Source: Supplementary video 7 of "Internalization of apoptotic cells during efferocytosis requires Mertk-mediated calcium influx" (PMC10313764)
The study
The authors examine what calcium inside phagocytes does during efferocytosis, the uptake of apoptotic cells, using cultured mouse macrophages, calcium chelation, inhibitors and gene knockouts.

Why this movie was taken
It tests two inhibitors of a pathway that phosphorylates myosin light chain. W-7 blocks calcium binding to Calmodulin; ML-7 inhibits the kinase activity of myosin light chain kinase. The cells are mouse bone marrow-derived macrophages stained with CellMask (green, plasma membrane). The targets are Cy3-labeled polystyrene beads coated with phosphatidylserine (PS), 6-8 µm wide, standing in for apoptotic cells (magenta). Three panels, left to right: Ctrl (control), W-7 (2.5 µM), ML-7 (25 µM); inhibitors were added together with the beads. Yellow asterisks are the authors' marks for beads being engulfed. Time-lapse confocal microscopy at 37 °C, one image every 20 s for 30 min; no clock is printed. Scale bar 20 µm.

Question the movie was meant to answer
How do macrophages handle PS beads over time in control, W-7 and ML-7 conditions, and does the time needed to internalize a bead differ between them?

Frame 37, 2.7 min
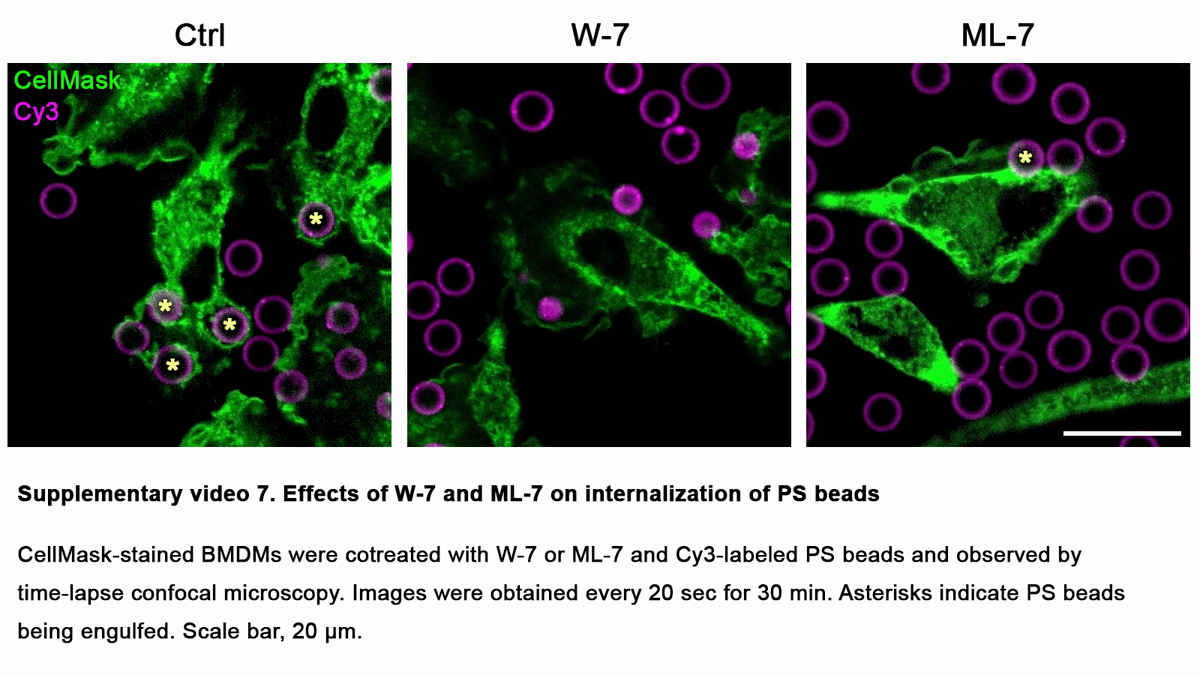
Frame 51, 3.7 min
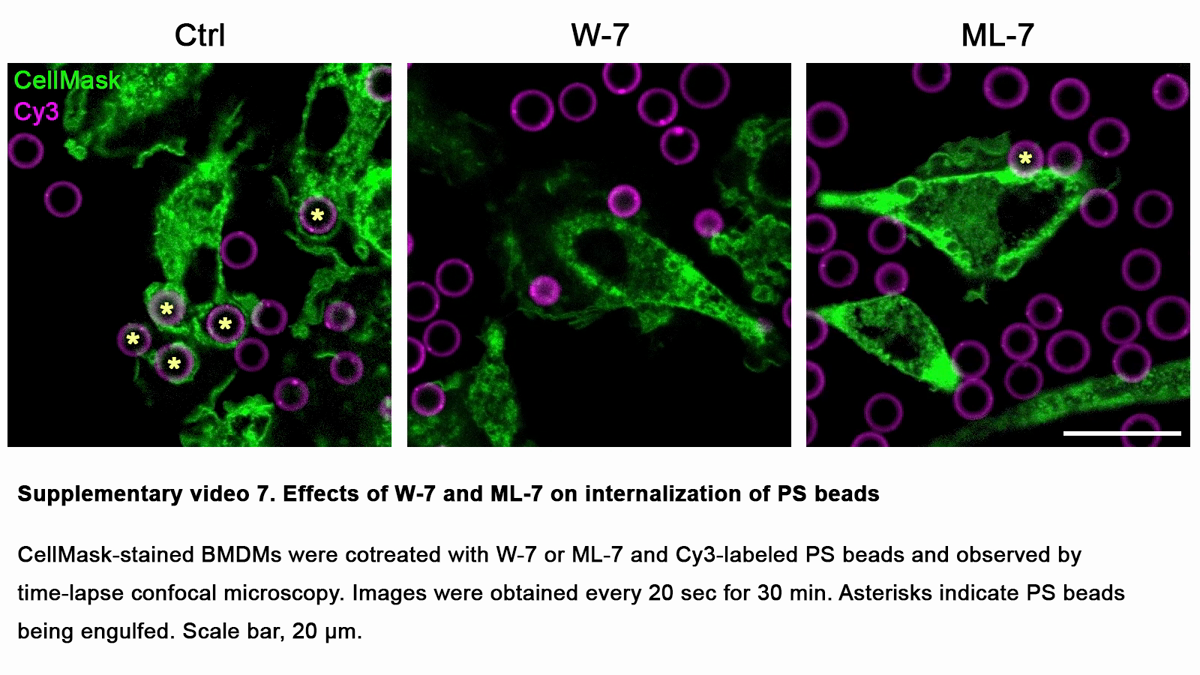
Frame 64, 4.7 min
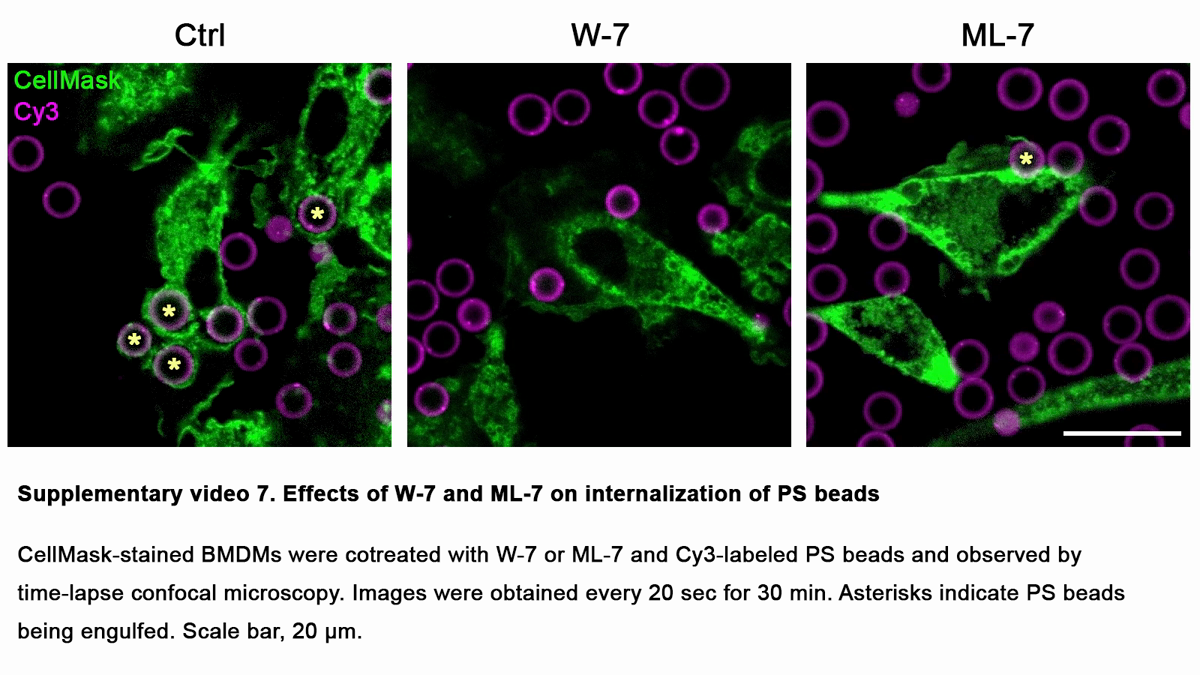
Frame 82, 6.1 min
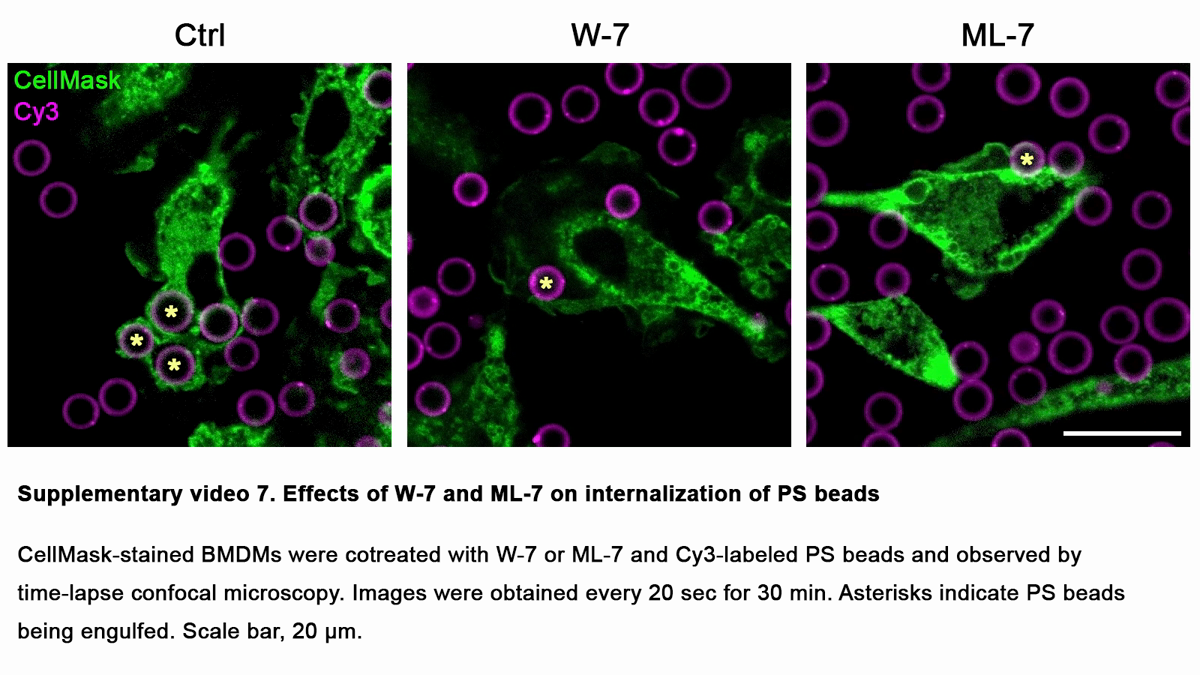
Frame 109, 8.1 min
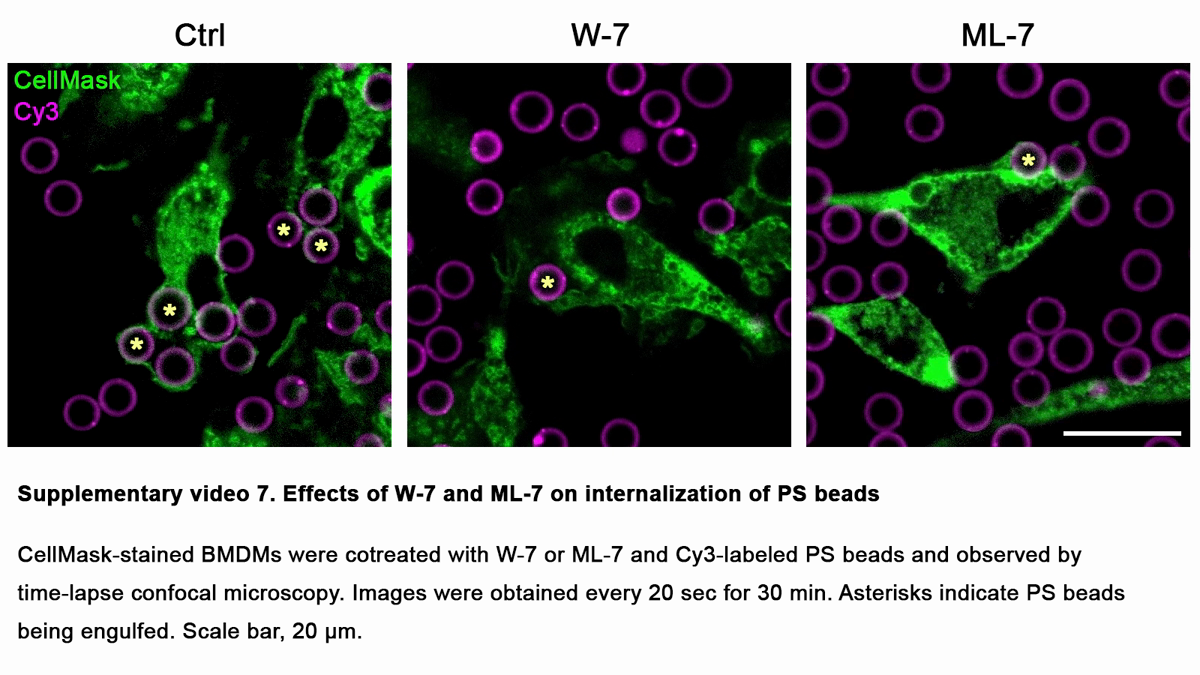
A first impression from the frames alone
A control bead rests at the central cell for over 20 min with an incomplete CellMask rim and is never marked. Seen: this bead lies beside the cell's thin flank from about 2.5 min. CellMask is evident on its cell-facing side by about 6-8 min, yet the outer side remains mostly Cy3-only and it is unmarked at 30.0 min. Meanwhile the same cell takes up several neighbouring beads. Inference: stalled or never-initiated cups also occur without drugs, perhaps because the contact lies on a cytoplasm-poor flank, or because the cell commits resources elsewhere. It matters for the movie's question: a partial rim under W-7 or ML-7 is not by itself drug-specific, and timing only marked beads omits non-progressing control contacts.

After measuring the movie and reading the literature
An untreated macrophage leaves one bead half-wrapped
In the drug-free control, 1 of 8 measured beads on one macrophage stayed only about half outlined by cell membrane for about 27 minutes in this optical section, while the same cell wrapped neighbouring beads; slow or stuck cups of this kind are already known.

To swallow a target a macrophage must wrap membrane round it, close the cup and pull it in. The tests that would settle this case, a 3D stack and a probe of bead exposure, do not exist for this movie. What follows holds for one optical section, and for 1 of 8 measured beads on one control cell.

The bead arrives at about 2.7 min against the thin right flank of the central cell. I followed its outline through the roughly 89 distinct images. Green membrane covered 11% of the outline at 3.7 min, 33% at 10.8 min and 46% at 30 min. Growth fell from about 3.8% of the outline per minute to 0.8%. A tangent wall would cover only about 18% by geometry. So a cup began, then slowed sharply near half-way. It was still creeping upward at the end, so a true stall is not shown.

The main danger is that membrane dye fades on finished beads, and final coverage of this bead overlaps that of faded neighbours. Two measurements help. Its coverage never exceeded 49%, whereas all 5 plotted neighbours reached about 80% or more at some time. Its dimmest arc was 7.8 grey levels, like 2 of 2 free beads, whereas 6 of 7 neighbours stayed at 34.5 or more. That arc test did not transfer: apparently engulfed beads in videos 4 and 8 also faded to free-bead levels. A flank bead in the video 4 control, at 29% coverage, is therefore only a candidate repeat. An automatic census failed and is discarded.

The cause is untested. The same cell wrapped beads at its thin lower end, and one neighbour finished wrapping after about 15 min of partial coverage, so neither thin cytoplasm nor exhausted capacity is a sufficient explanation by itself.

The paper shows this field in Fig. 4B without marking the bead. Its timing runs from cup formation to complete enclosure and pulling in, so by definition an unfinished bead has no value in Fig. 4C. That part of the reader's point is fair. But ML-7 also has unmarked partial beads by eye; leaving them out could even understate the drug effect, and the flow cytometry in Fig. 4A does not depend on marked beads.

Stalled cups are established: PMC2991294 describes a bottleneck near half-engulfment and offers unfavourable sites near the cell edge or nucleus as an alternative; PMC13061334 models tension-induced stalling. What remains is a single example in a different uptake system, with a modest caution about timing only finished beads.

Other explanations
1. Wrapped outside the section, or by a rim too dim to see (about 15%). Against: it never showed a wrapped phase, and its far arc equals free beads in this movie. Not excluded without 3D.
2. Passive contact only (about 5%). Against: coverage well beyond a tangent wall. Its movement suggests adhesion, but cell displacement was not measured.
3. Merely slow, needing more than 30 min. Cannot be separated from a stall: the late slope extrapolates to roughly another hour.
Possible causes, all untested at n=1: a local limit of the thin flank or nuclear region (weakened because the same cell wrapped beads at its thin lower end); cell resources spent on many beads (weakened because one neighbour finished wrapping at about frames 245-280 after about 15 min of partial coverage).

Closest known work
Nearest opened: PMC2991294. It reports complete uptake or stalled cups, a bottleneck around half-engulfment, and as the alternative that particles sit on membrane unable to engulf them, such as near the cell edge or nucleus. Same: an incomplete cup near half, and nearly the reader's location idea. Different: Fc-receptor uptake of IgG particles, plus a model. Left as new: only one example with a PS bead in an untreated mouse marrow macrophage.
PMC13061334 (opened): model in which membrane tension stalls engulfment; cites the bimodal outcome.
PMC2736656 (van Zon 2009; tried, not in the open collection): known here only through the two papers above.
PMC5380344 (not opened): Rac1/RhoA balance and phagocytic appetite.

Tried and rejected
Automatic census of partly covered beads at frame 402: rejected, because it picked up panel borders and scored faded beads as partial (a bead of the same cluster scored 0.08).
Lowest-arc test in videos 4 and 8: came out against its general use. Apparently engulfed beads there had late arcs of 1 and 6 after earlier coverage of 0.74 and 0.89. It is kept only in the main movie, together with the bead's history.
Video 8 tracks of two beads: rejected, locked on the white border.
A second unmarked control bead, lower right of the cluster, rose to about 0.8 then fell to 0.4-0.5 with a late gap (lowest arc 19.2). Fading, reopening and a neighbouring cell's membrane cannot be separated; a lead only.
By eye, several ML-7 beads are also partial and unmarked at 30 min, so omission is not confined to control and its net bias is unknown.

